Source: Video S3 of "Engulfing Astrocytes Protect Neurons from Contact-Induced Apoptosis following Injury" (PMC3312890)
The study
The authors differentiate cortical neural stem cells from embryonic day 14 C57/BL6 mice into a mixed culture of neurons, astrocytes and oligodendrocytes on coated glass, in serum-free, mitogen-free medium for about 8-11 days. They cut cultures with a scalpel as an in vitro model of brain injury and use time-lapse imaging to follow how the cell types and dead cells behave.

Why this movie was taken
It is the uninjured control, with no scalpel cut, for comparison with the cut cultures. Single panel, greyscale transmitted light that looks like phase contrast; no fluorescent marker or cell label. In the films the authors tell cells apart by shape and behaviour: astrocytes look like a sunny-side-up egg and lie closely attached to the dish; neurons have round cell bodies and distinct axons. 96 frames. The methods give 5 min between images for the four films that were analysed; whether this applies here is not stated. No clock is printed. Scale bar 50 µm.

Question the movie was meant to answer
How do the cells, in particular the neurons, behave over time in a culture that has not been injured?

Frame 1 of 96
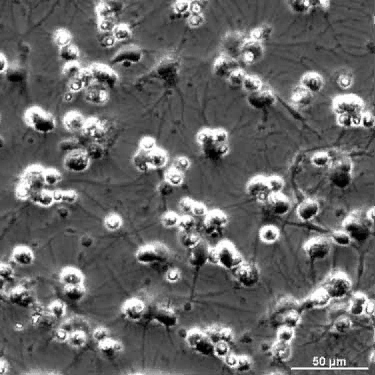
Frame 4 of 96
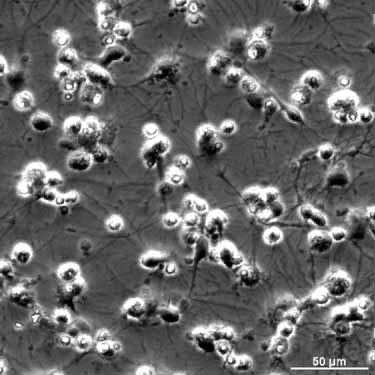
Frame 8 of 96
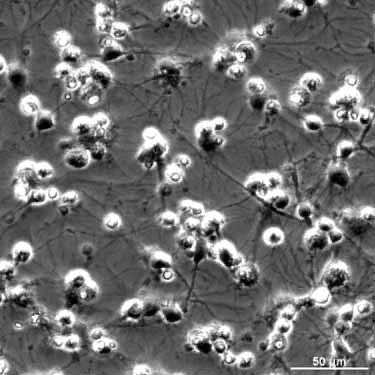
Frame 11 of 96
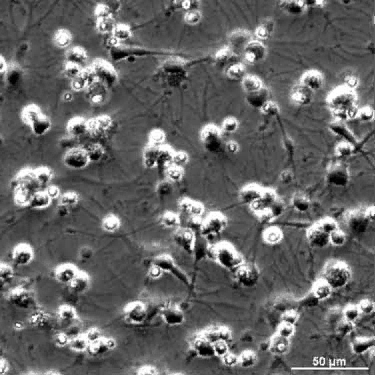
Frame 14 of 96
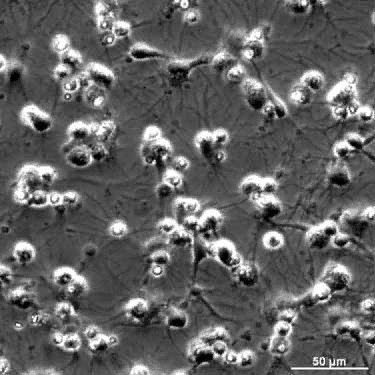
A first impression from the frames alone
Bright inclusion inside a pale cell becomes two-lobed near frames 55-58 and is never cleared. From frame 1 this cell holds one very refractile inclusion, roughly 4-7 µm across. From about frames 55-58 the inclusion looks like two adjoining beads (a figure of eight), and it keeps that form to frame 96 while the host holds its position. My notes missed it. It could be an engulfed corpse or pyknotic nucleus in a phagosome that splits or turns but is not degraded. It could also be a dead cell with a condensed, dividing nucleus, or refractile vacuoles. In a study of how glia handle dead cells, a stored, undigested body in an uninjured dish would matter. Seen: the inclusion, its change and its persistence. Inferred: engulfment.

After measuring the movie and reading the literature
Bright double bead persists but never splits
One bright body in a pale round cell keeps its size for the whole film and already looks double at frames 24-30, so there is no sign that it splits near frames 55-58, although why its look changes is not settled.

In these dishes many cells die without any cut, and dead cells with condensed, refractile nuclei lie among the living. The question was whether one bright body in a pale round cell becomes two near frames 55-58 and is then stored by a living glial cell. Two tests the second claim needs, a label for engulfment and one for death, cannot be run on this unlabelled single plane. A field-wide test for a shared optical cause was run and did not support one.

The body is real. It is present in 96 of 96 frames at about 6.8 by 4.6 µm. The late figure of eight is real too, in 49 of 49 frames from 48 on.

The split is not seen. Two dimples are present in 7 of 7 frames at 24-30, in 2 of 17 at 31-47, and then throughout. The order holds across depth thresholds, although at the strictest one the double look is firm only from 55, which is probably what the first reader saw. Spacing is about 2.6 µm at 24-30 and 2.7 µm later, and the long axis does not grow. A body that divides should lengthen or part, and should not look single again.

Why the look changes is not settled. Saturation falls, the field sharpens and the body turns, and blurring the clear frames 59-80 by one pixel leaves the double look in 1 of 22. That shows such effects can hide it. Against a whole-field cause, frames 19-23 are sharp and not double, frames 24-30 are softer and double, correlations within frames 1-50 are not significant, and pits in other bright bodies do not follow the target (0.11). That pit detector is weak, finding the target's own two pits in 5 of 38 late frames. Tilt or height of this one body is my preferred cause, inferred; slow internal change stays at about one quarter.

The body, carried with its pale cell, shifts 11.6 µm against about 1.3 µm of field drift. The cell is round and haloed, unlike the flat astrocytes described. A dead cell with its own condensed nucleus is likeliest, at about one half; an engulfed corpse about one quarter.

One similar cell in injured film S5 has a bright body that goes from ring to solid to spotted. None was noticed in sparse frames of S1, S2 or S4.

The paper does not mention this cell, but reports with labels that astrocytes keep engulfed corpses for days; the same group later says almost two weeks. Nothing new is left to claim from this single body.

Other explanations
1. True splitting near 55-58, 0.05. For: clearest from 55 at the strictest threshold. Against: double at 24-30 in 7 of 7; spacing and length unchanged.
2. Slow internal change of the lower bead (falling density, early digestion, swelling), 0.25. For: the dimple deepens over the film; other bright bodies do not show the same rise. Against: the solid look returns at 31-47; size constant.
3. Whole-field focus or brightness drift alone, unlikely. For: raw correlation -0.77 and blur control. Against: frames 19-30 and the field pit test.
4. Identity: engulfed corpse in a living astrocyte, 0.25. For: known in this culture. Against: round haloed cell about 13 µm by eye, carried along, not a flat 'fried egg'; one plane, no label.
5. Identity: dead cell with pyknotic nucleus, 0.5. For: round pale form, no processes seen, dead cells common here. Against: no death dye; frame-to-frame similarity did not separate live from dead (0.92 versus 0.84-0.90 for two floaters and 0.94 for an attached cell).

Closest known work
PMC3312890 (opened, the source): same culture; dead cells stored undegraded in astrocytes, shown with stains, confocal and electron microscopy. Differs: mostly injured cultures or added dead cells; does not mention this cell.
PMC4865996 (opened, passages): same group; says astrocytes take almost two weeks to degrade ingested dead cells, citing actin rings and poor acidification. Differs: studies amyloid-beta.
PMC9592609 and PMC10329692 (search openings only, not opened): astrocyte clearance of microglial debris; nuclear condensation in stressed neuronal cells.
Left as new: nothing established. Persistence is expected if the body was engulfed, and also if it is a dead cell; the split is not seen.

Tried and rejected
Splitting, by bead spacing and outline: not supported. Whole-field sharpness as the sole cause: frames 19-30 do not fit. Field-wide pit count in other bright bodies: no match to the target, but the detector misses most known target doubles, so inconclusive. Host circle fit, to ask whether the body turns rigidly with the cell: unstable, values not used. Frame-to-frame similarity as a live/dead test: no separation, and some followers drifted. First floater crops missed their targets. The first version of this report called the change an artefact; withdrawn because the field test did not support a shared optical cause.

